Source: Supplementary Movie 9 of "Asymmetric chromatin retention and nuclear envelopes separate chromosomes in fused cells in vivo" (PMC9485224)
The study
The authors use a pulsed laser to fuse neural stem cells (neuroblasts) with neighbouring ganglion mother cells (GMCs) in intact, dissected third-instar Drosophila larval brains, and ask how chromosomes of the two origins behave. They also film unfused neuroblasts for comparison. Neuroblasts are about twice the size of GMCs and divide asymmetrically.

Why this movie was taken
It is a control observation on the centromere marker, apparently in an unfused wild-type neuroblast (its full legend was not available). Labels in the frames give His2A-RFP in white (histone, reports chromatin) and Cid-EGFP in cyan (centromere-specific histone H3 variant, reports centromeres). Surrounding cells carry both markers too. There is one merged panel, from live spinning-disc confocal imaging. The printed clock (h:mm:ss) ends at 1:07:30; frames are about 30 s apart, judging from the frame count. Scale bar 5 µm. No microtubule or membrane marker is shown.

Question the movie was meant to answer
Where are the Cid clusters relative to the labelled chromatin in the neuroblast, and does this relationship change over time?

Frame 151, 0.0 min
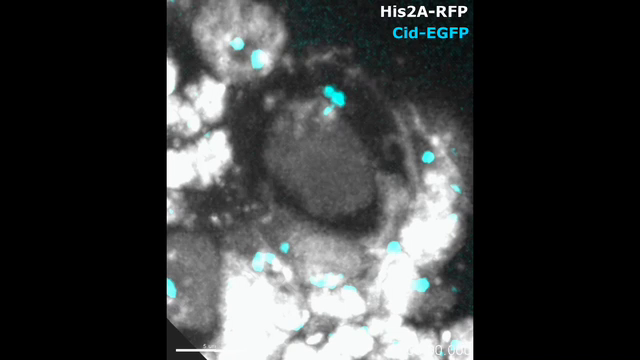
The large central cell is an interphase neuroblast, a stem cell that divides unequally to renew itself and bud off a small GMC, usually from its basal side. Its His2A-RFP is faint and mostly evenly spread through an oval nucleus roughly 7-9 µm across, with no condensed chromosomes, so its chromatin is decondensed. The smaller nuclei crowded below and beside it are far brighter, probably GMCs and neurons with more compact chromatin.

Cid replaces histone H3 in centromeric nucleosomes, where kinetochores assemble at mitosis. A fly neuroblast has eight chromosomes, yet only about three Cid spots are visible here, so centromeres are probably pooled, although some may lie out of plane. They gather at one end of the nucleus, away from most of the small cells. That fits a Rabl arrangement, in which centromeres stay where anaphase pulled them; in this study's colcemid movie, which also carries a microtubule marker, the Cid cluster at first lies near the apical microtubule-organizing centre. Neither centrosome nor polarity is marked here.

The nucleus carries a patch of brighter His2A foci, probably pericentromeric heterochromatin, on the side facing the cluster. The smallest spot lies on these foci, while the larger two sit at and just beyond the visible His2A boundary. The strong Cid overlay partly hides any His2A directly beneath it, so this does not show that the spots lack chromatin. The movie tests whether this offset persists, and whether it changes if the cell enters mitosis.

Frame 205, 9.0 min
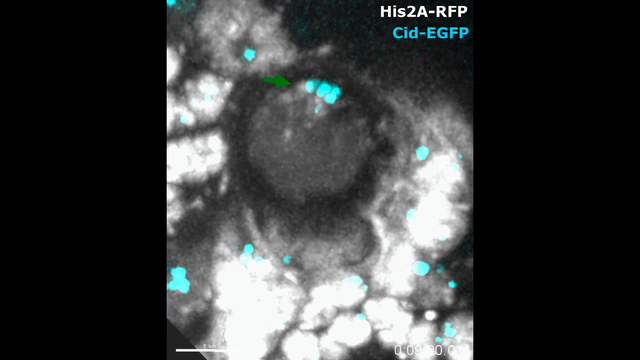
The neuroblast stays in interphase and keeps its centromeres pooled at the same pole, which points to stable anchoring there. Over these nine minutes its nucleus rounds up and its bulk shifts about 1 µm toward that pole. Neighbouring cells shift the same way by roughly 0.4-0.9 µm, so most of this is probably tissue drift rather than a nuclear movement; the Cid cluster moves about 0.5 µm and ends only slightly closer to the nuclear centre. A shelf of brighter His2A now reaches the near end of the Cid row, supporting the idea that the cluster sits on the tip of the nucleus rather than free in the cytoplasm. How much chromatin lies directly under the spots cannot be judged, because the strong Cid overlay hides it.

The row resolves into four or five spots by 7.5 min, up from about three. Centromeres may be separating slightly, or more may have come into the focal plane. Small brighter chromatin foci beneath the cluster are probably pericentromeric heterochromatin; they were present at the start, so they are not a sign of condensation, and the rest of the nucleus remains diffuse. Microtubule pull from an apical centrosome could hold the centromeres there, although neither is labelled.

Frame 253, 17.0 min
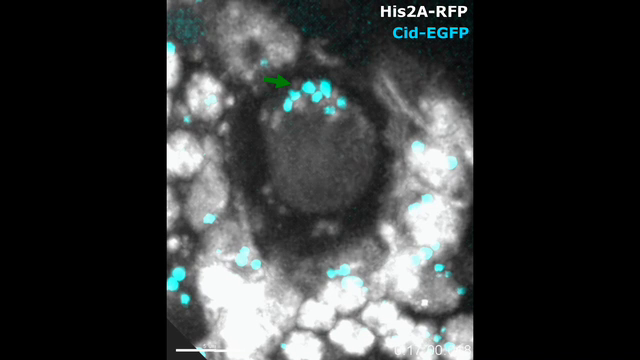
The neuroblast's centromeres spread out while staying at the same nuclear pole, so they appear confined to a region rather than locked together. The compact row splits into two groups by about 11 min and spans about 5 µm by 12 min, up from 2.5 µm; by 17 min the gap has filled and roughly seven Cid spots form an arc about 4.5 µm wide. Seven approaches the eight chromosomes, so most centromeres may now be resolved singly. However, nuclei appearing and disappearing around the neuroblast suggest the focal plane has shifted, which could add spots.

Small patches of brighter His2A now lie between and beneath the spots, probably pericentromeric heterochromatin. They link the arc to the main nucleus, so the spots cap a string of heterochromatin foci at the nuclear edge. The nuclear bulk has moved a little under 1 µm away from this pole, so its earlier approach was not a lasting trend. The remaining chromatin stays diffuse: the cell is still in interphase, and loosening of the cluster ahead of prophase is only a possibility.

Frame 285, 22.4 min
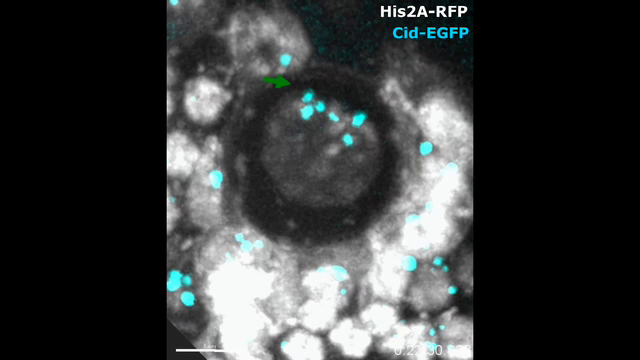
The neuroblast is probably entering prophase, and its centromeres are leaving their tight polar array. The Cid arc opens into a ring-like group that resolves into about eight spots by 19.7 min, matching the eight chromosomes. Over the next three minutes it deepens into the nucleus, one spot reaching roughly 3 µm below the outermost. The drop to six at 22.4 min is better explained by overlap or loss of focus than by re-pooling.

Beside the ring, a pocket of apical nucleus comes into view from about 18 min that is poor in His2A but filled with a faint, diffuse Cid-EGFP signal. It is probably the nucleolus: fly centromeres often sit at its edge, and Cid accumulates with its loading factor CAL1 in nucleoli of male meiotic cells (PMC4852514). The pocket signal fades by about 22 min, as expected if the nucleolus is breaking down. No nucleolar marker is present.

His2A patches brighten beside the spots and, by 22.4 min, the rest of the nucleus turns mottled, consistent with chromosomes starting to condense. The cell outline also becomes nearly circular, as expected of mitotic rounding, although a focal shift could contribute.

Most spots now lie within or at the edge of the His2A-labelled nucleus. The earlier offset therefore probably reflected a chromatin-poor nuclear region, part of it nucleolus, rather than centromeres outside the nucleus. The nucleus still has a clear outline.

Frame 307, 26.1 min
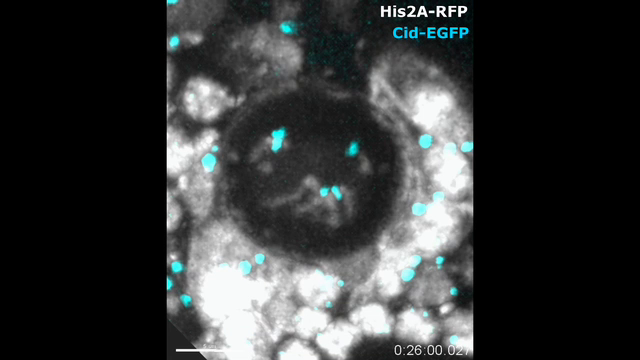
The neuroblast completes prophase and its nucleus has probably just become permeable, confirming mitotic entry. Its His2A mottling sharpens into separate threads by about 24 min, as compaction draws chromatin into individual chromosomes. The diffuse nuclear haze and nuclear boundary then fade, mostly after 25 min, which fits escape of free histone into the cytoplasm. In fly neuroblasts this need not mean the envelope vanishes: they undergo a semi-closed mitosis, losing all nuclear pores and the diffusion barrier while a lamina-supported, perforated envelope persists (PMC8491657). No envelope marker is present here.

The polar centromere array breaks up at the same time. Cid spots separate into a group on one side, a lone spot on the other, and two spots near the cell centre, some 3-4 µm deeper than before; part of that shift is movement of the whole cell. Chromosome arms trail from several spots away from the former pole, preserving Rabl orientation into prophase. Cid now sits on or beside condensed chromatin, so the early offset looks like centromeres leading poorly visible chromosomes. Spindle microtubules probably drive the latest movements; five visible spots suggest others overlap or lie out of focus.

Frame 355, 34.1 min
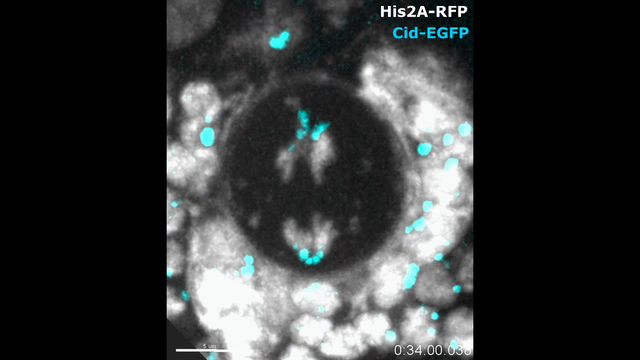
The neuroblast passes from prometaphase into anaphase. Between 26 and 30 min its chromosomes gather from scattered positions into a band across the cell. By 30 min some Cid spots are paired across this band, about 1 µm apart, as expected when sister kinetochores attach to opposite poles. A compact metaphase plate forms by 31.4 min, off-centre toward the small cells, and holds to about 33 min.

Sisters separate in the next half minute, and by 34.1 min the two Cid groups lie about 10 µm apart with chromosome arms trailing in V shapes. Cohesin cleavage after the spindle checkpoint is satisfied probably triggers this; microtubules then pull the kinetochores poleward.

One set returns to the pole where centromeres sat in interphase, recreating the Rabl orientation and probably marking the future neuroblast side. At about 33.6 min both sets have a Cid spot running ahead of the chromatin, by nearly 2 µm on this side and just over 1 µm on the other. By 34.1 min the lead is still about 1.7 µm on the future neuroblast side but under 1 µm in the opposite set, so the two sides differ in degree rather than in kind. Pulling force could stretch these centromeres, but dim His2A or focus could exaggerate the gap. No cleavage furrow is visible yet.

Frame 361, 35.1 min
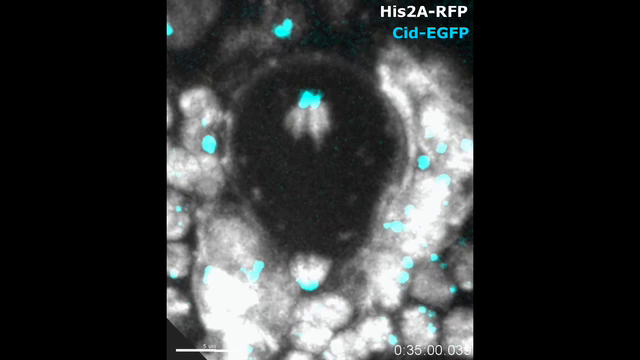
The neuroblast moves into late anaphase and begins its unequal cleavage. Its two Cid groups separate from about 10 to 14 µm within a minute, mostly in the first 30 s. The cell lengthens and becomes pear-shaped as its flanks draw in near the small cells. Anaphase B spindle elongation probably drives the separation while cortical actomyosin starts the furrow; neither is labelled, and cytokinesis is incomplete. The basally shifted narrowing leaves one chromosome set in a small bud, the prospective GMC, and the other in the large neuroblast half. This supports the earlier polarity guess.

On the neuroblast side, the ragged, leading Cid spots gather into a compact cap touching the chromatin, so that 1-2 µm gap was transient. Relaxing kinetochore tension or chromosomes catching up could explain this, though refocusing may contribute. The GMC-side chromatin compacts into a bright cup edged by a Cid crescent. Both sets therefore keep centromeres poleward and arms trailing, the orientation that could seed the next interphase Rabl arrangement.

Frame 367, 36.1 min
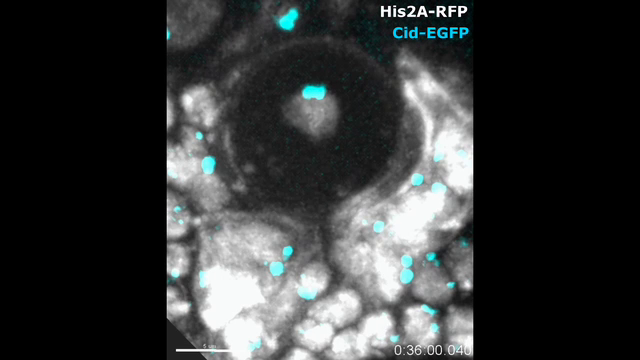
The neuroblast enters telophase as its cleavage furrow closes almost completely. In about a minute the pear-shaped cell becomes a nearly round neuroblast, and the broad passage to the basal chromosome set narrows to a thin dark track, with neighbouring cells filling the space alongside. An actomyosin ring probably drives this; without a membrane marker, final separation (abscission) cannot be judged. The Cid groups move only about 1 µm further apart, so spindle elongation is ending as constriction finishes.

On the neuroblast side, the two trailing chromatin lobes merge into a rounded, dimmer His2A mass, while GMC chromatin stays smaller and at least as bright as before. In other work on these cells, His2A weakens in the neuroblast nucleus at this stage because its genome decondenses to fill a larger nuclear compartment, and the persisting envelope reseals around each set about 200 s after anaphase onset (PMC8491657). That fits the timing here, although the envelope is unlabelled and defocus could add to the dimming.

The neuroblast's Cid forms a compact bar at the apical chromatin edge, and most GMC Cid stays at the opposite, basal edge. Centromeres thus enter nuclear reassembly already polarized, close to the arrangement seen in interphase.

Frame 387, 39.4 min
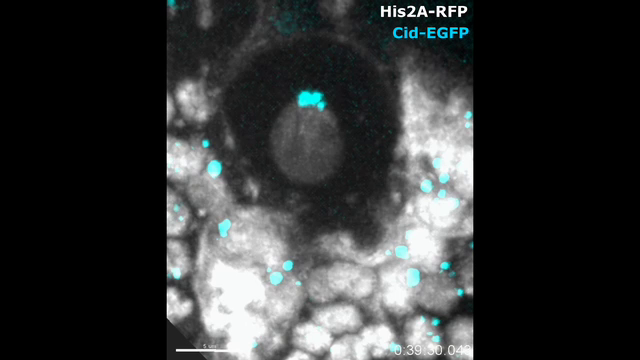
The neuroblast leaves telophase and rebuilds its interphase nucleus, which grows mainly away from the apical centromeres. The chromatin mass expands from about 4 to 5.5 µm wide and lengthens to just over 6 µm while His2A dims and becomes smoother, as expected when chromosomes decondense. In other work, growth of the neuroblast nucleus at this stage depends on the supply of ER and nuclear membrane, most of which this daughter inherits (PMC8491657). Until about 37.8 min the mass tapers to a basal point, probably the last trailing arms or remnants of the central spindle, and then rounds up by 38.3 min.

The Cid bar moves only about 0.5 µm while the nucleus swells basally, so the apical offset is inherited from anaphase and kept as chromatin fills in behind. By 39.4 min the bar loosens into about three touching spots that still jut from the His2A edge, much as at the start. Retained astral microtubules could hold them there.

The neuroblast also loses its mitotic roundness, extending basally between small cells, though focus drift may contribute. The GMC's chromatin dims and its Cid crescent shrinks to traces by about 37.5 min, more likely leaving the focal plane than dispersing; I can no longer identify it confidently after 38.3 min.

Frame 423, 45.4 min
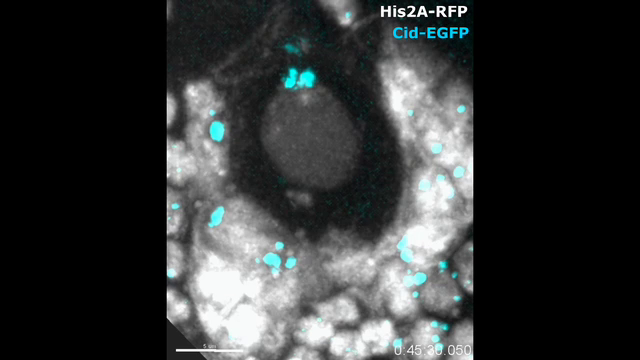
The neuroblast is now in early interphase and finishes most of its nuclear rebuilding, at a falling rate. The nucleus goes from about 5.4 × 6.3 to 7.3 × 8.2 µm, with roughly two-thirds of the gain in cross-section in the first two minutes, by 41.4 min, and only slow swelling after that. This fits other work, in which neuroblast nuclear growth levels off about 8 min after anaphase onset (PMC8491657). Faint His2A streaks present at 39.4 min smooth out over the first few minutes, so the last chromosome territories are decondensing.

The nucleus and Cid cluster advance apically together by about 2 µm by 42 min, then settle back slightly. Neighbours on both flanks move the same way by about 1-2 µm while the basal cells hardly move, so much of this is the neuroblast and its flanks shifting, not the centromeres being pulled away from their nucleus. Within the cell, the Cid keeps its place on the apical tip while the nucleus lengthens away from it. The nucleus tapers toward Cid, as if held or pulled from that end, perhaps by centrosomal microtubules. The cluster ends close to the apical cell edge.

Cid loosens into two adjoining groups by 44.4 min, and brighter chromatin, probably pericentromeric heterochromatin, lies beneath them by 42-45 min. Most Cid still lies beyond visible His2A, so the starting offset has been re-established in this new cycle.

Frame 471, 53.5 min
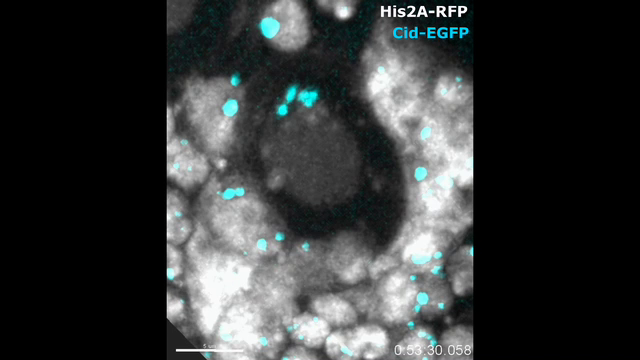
The neuroblast remains in early interphase, its centromeres still polarized but more loosely clustered. Its nucleus has almost stopped growing, at about 7.5 µm across, so post-mitotic swelling is probably near completion. The two Cid groups have become three by 46.8 min and resolve briefly into about five spots at 50.8 min. By 53.5 min three groups span about 3 µm, up from 2.4 µm. This resembles the loosening in the previous interphase, so centromeres can again shift within a shared apical domain, though overlap and focus make spot counts unreliable.

The Cid cluster and nucleus move basally together by about 1.3 µm, mostly after 49.5 min, as if still mechanically coupled. Changing microtubule forces or pressure from neighbours could move them; a small nucleus appearing apically suggests that tissue movement or a focal shift contributes. Brighter His2A patches beneath the cluster probably mark pericentromeric heterochromatin linking it to the nucleus. Most Cid still lies just beyond visible chromatin, so the offset persists, and no condensed chromosomes signal another mitosis.

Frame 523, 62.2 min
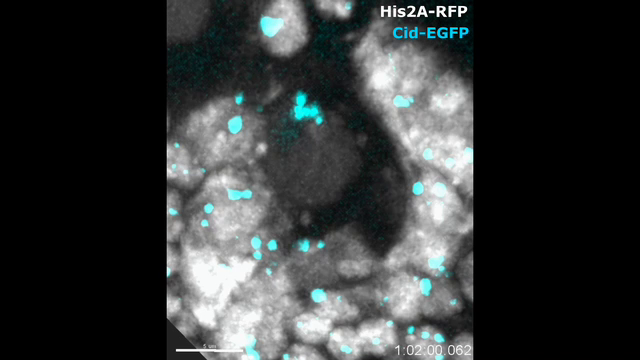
The neuroblast stays in interphase, and its centromeres draw back together instead of continuing to spread. Three Cid groups spanning about 3 µm at 53.5 min join into a continuous arc by 57.8 min, then a knot about 2 to 2.5 µm across. The loosening noted earlier was therefore reversible and no sign of approaching mitosis; His2A also stays diffuse. Centromeres probably jostle within a shared apical domain, although rotation of the cluster toward the viewing axis could also make it look tighter.

The cluster settles about 1 µm basally while the nucleus moves less and shows a similar or slightly smaller cross-section. Cid's inner end touches brighter chromatin foci and the rest still projects beyond visible His2A, so the offset persists through this reshaping.

A faint Cid-EGFP haze strengthens beside the cluster from about 54 min and most clearly after 59 min. It fills a pocket at the nuclear shoulder where His2A is well below the rest of the nucleus, just like the pocket seen before the previous prophase. It is therefore probably diffuse Cid in the nucleolus, with the centromeres at its edge. Out-of-focus centromeres explain it less well, because they would not make a matching gap in His2A. Growth of the nucleolus or a small focal shift could bring it into view.

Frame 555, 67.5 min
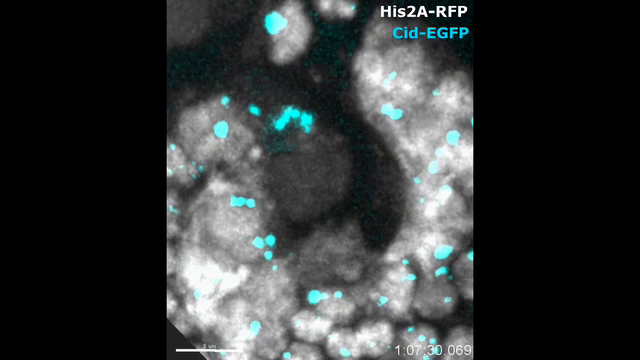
The neuroblast ends the movie in interphase, with its centromeres still confined to the apical side of its nucleus and shuffling within that domain. The Cid knot opens into an arch by 64 min, separates into two groups at about 65 min, and rejoins by 66.7 min as an arc about 3 µm wide. Opening and tightening therefore recur without mitosis, although rotation or focus could alter the apparent spacing. Cluster and nucleus also shift basally together by roughly 0.5-1 µm, consistent with continued mechanical coupling.

Cid still lies mostly just beyond visible, diffuse His2A. The diffuse Cid haze persists in the His2A-poor pocket between the cluster and the nuclear shoulder, so the centromeres continue to border what is probably the nucleolus. This gives a simple reason why they look detached from chromatin: the nuclear region next to them holds little His2A. A separate spot near the neighbouring nucleus comes and goes, so its owner is uncertain.

Across the movie, the offset changes with the cell cycle: it is lost as chromosomes condense and regained after division. Polarity inherited from anaphase, perhaps maintained by a microtubule tether, best explains the apical position; the offset need not mean centromeres have left their chromosomes.

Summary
This neuroblast carries its centromeres as a polarized group from one interphase to the next. Cid pools at the apparent apical side of the diffuse interphase nucleus (0-9 min), spreads across that pole from about 11 min and deepens into the nucleus by 22.4 min as chromatin begins to condense. From 18 min it borders a His2A-poor pocket with faint diffuse Cid, probably the nucleolus, whose signal fades by about 22 min. The nucleus loses its histone haze at about 25-26 min; in these cells that means loss of pores and barrier while an envelope persists (PMC8491657). Chromosomes align by 31.4 min and sister sets separate just after 33 min, probably pulled by kinetochore microtubules.

At 35.1 min both sets lead with Cid, about 14 µm apart, as the cell cleaves unequally into neuroblast and small basal GMC. The furrow is nearly closed by 36.1 min. The neuroblast's chromatin then decondenses and its nucleus expands behind the apical Cid bar, mostly before 41.4 min. The offset is back by 45.4 min and lasts to 67.5 min while the cluster opens and tightens. Anaphase pulling thus sets up the polarity, and a microtubule tether to the apical centrosome, unlabelled here, probably maintains it.

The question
The movie answers this partly. In interphase, Cid clusters sit at or just beyond the apical edge of visible His2A, against brighter chromatin foci (0.0, 45.4 and 67.5 min). The relationship changes: most spots lie within or at the edge of labelled chromatin by 22.4 min, and on or beside condensed chromosomes by 26.1 min. Cid leads both anaphase sets, further on the neuroblast side at 34.1 min, caps both at 35.1 min, and projects again by 39.4 min.

This cycle of loss and return is clear for one neuroblast. Whether interphase centromeres truly lack surrounding chromatin is unresolved: strong Cid overlay hides His2A beneath it, focus drifts, and the envelope is unmarked. A neighbouring nucleolus would explain much of the apparent gap.

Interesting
First, the interphase cluster loosens and tightens without mitosis (53.5-67.5 min). Centromeres may be individually tethered and jostled by microtubules. I am moderately confident of the shape changes, less of the cause, since rotation could mimic them. In this study's colcemid movie the apical organizing centre fades and the Cid spots scatter toward the cell centre, which supports a microtubule link, but that cell seems to have entered mitosis. Volumetric imaging of colcemid-treated cells held in interphase, with centrosome and envelope markers, would test it.

Second, diffuse Cid fills a His2A-poor pocket beside the centromeres before prophase (18-22 min) and again late in the next interphase (after about 54 min). It may be a nucleolar store of Cid: in fly male meiosis Cid accumulates with CAL1 in nucleoli (PMC4852514). I am fairly sure of the pocket, less of its identity. A nucleolar marker with volumetric Cid imaging would test it, as would asking whether disrupting nucleoli releases the centromeres.

Third, the sister sets are equally bright at 34.1 min, but by 36.1 min the neuroblast's chromatin is dimmer and its nucleus soon expands, while the GMC's stays small and bright. Other work traces this to unequal resealing of the envelope and unequal supply of ER and nuclear membrane (PMC8491657). I am fairly sure of the difference, though focus contributes and the GMC signal is saturated. Whether centromere polarity also differs between the daughters is open; following both through G1 in full volumes would show it.

